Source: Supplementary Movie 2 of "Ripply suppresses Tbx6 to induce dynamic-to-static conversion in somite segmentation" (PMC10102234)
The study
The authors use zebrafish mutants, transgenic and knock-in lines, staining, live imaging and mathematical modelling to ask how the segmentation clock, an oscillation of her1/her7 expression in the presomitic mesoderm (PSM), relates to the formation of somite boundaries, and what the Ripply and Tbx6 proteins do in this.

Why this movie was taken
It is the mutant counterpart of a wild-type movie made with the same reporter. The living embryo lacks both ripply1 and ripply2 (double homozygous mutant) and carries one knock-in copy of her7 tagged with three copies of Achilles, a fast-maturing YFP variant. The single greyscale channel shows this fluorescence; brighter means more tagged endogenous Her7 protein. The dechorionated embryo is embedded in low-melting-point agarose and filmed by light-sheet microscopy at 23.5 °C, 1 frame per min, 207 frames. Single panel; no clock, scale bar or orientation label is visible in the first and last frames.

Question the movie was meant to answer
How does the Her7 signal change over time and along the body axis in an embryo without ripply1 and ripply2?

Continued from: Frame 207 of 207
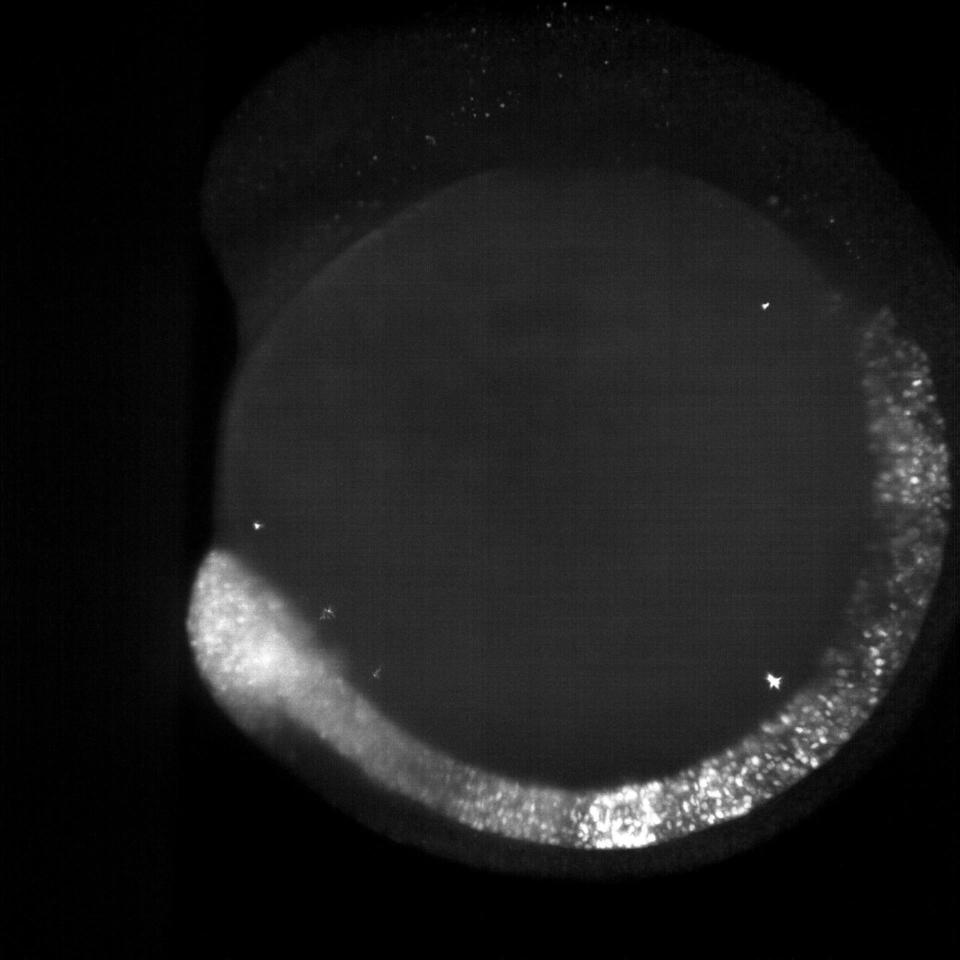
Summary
The paraxial mesoderm runs the segmentation clock, in which Her1/Her7 proteins repress their own genes and decay quickly, so Her7 rises and falls. Neighbouring cells normally keep in step through Delta-Notch signalling. At 0 min, Her7 is high in the tailbud and splits into bands farther anterior. Over the next 206 min, the tailbud pulses shallowly about every 40 min and successive waves leave the broad posterior zone. Each slows and brightens before replacing its predecessor as the strongest domain. Handovers occur near frames 11, 37, 72, 110, 146 and 187, so the later ones are 35–41 min apart. Each peak forms farther tailward as the axis elongates. Displaced bands break into bright and dim neighbours but do not clear. Ahead of them, weaker crests keep creeping trunkward through nearly stationary tissue, and patches there rise and fall with periods of about 80–90 min. Persistent Tbx6 probably sustains this: Tbx6 protein expands anteriorly after ripply1/ripply2 knockdown (PMC4178057), but it is not imaged here.

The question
Without Ripply1 and Ripply2, Her7 still sweeps toward the trunk in repeated waves that slow anteriorly (frames 1–207). They do not end there. Tissue that carried the brightest band at frame 1 is low near 55 and peaks again near 94; the tissue close to the front peaks near 50, is low near 95 and peaks again near 140. The anterior therefore goes on oscillating, at about half the tailbud's pace, rather than freezing or switching off. In the companion wild-type movie, Her7 at each anterior position falls to background within roughly 50–80 min of its last peak and stays there, and the Her7 front retreats through about 50° of arc around the yolk; in the mutant it moves by less than 10°. The tailbud period, about 40 min, is similar in both, so Ripplys seem needed to stop the clock, not to run it. This is one embryo of each kind, single cells were not tracked, and somite boundaries are not labelled.

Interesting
First, the oldest anterior tissue peaks twice at nearly equal height (frames near 50 and 140). That suggests a sustained slow oscillator rather than one ringing down, with its period levelling off at about twice the tailbud's. My confidence is moderate, because only two peaks fit in the movie. Tracking single nuclei for longer, and removing Tbx6 acutely, would test it.

Second, the Her7-positive region ahead of the brightest band grows to roughly twice its initial length (frames 1, 105, 207) while its front stays with about the same tissue. Growth therefore comes from tissue added behind as the peak zone retreats. I am fairly confident of this, less so of what fixes the old front. It may mark cells that matured before Ripply loss mattered, or where Tbx6 ends. Tbx6 staining at the front would test it.

Third, anterior Her7 returns in groups that peak in sequence (frames 94–138 and 160–207), with the inner and outer halves of the tissue rising nearly together. Local coupling may survive, or cells may simply keep the phases they left the PSM with. My confidence is moderate to low; acute Notch inhibition followed by measuring phase correlation between tracked nuclei would separate these.

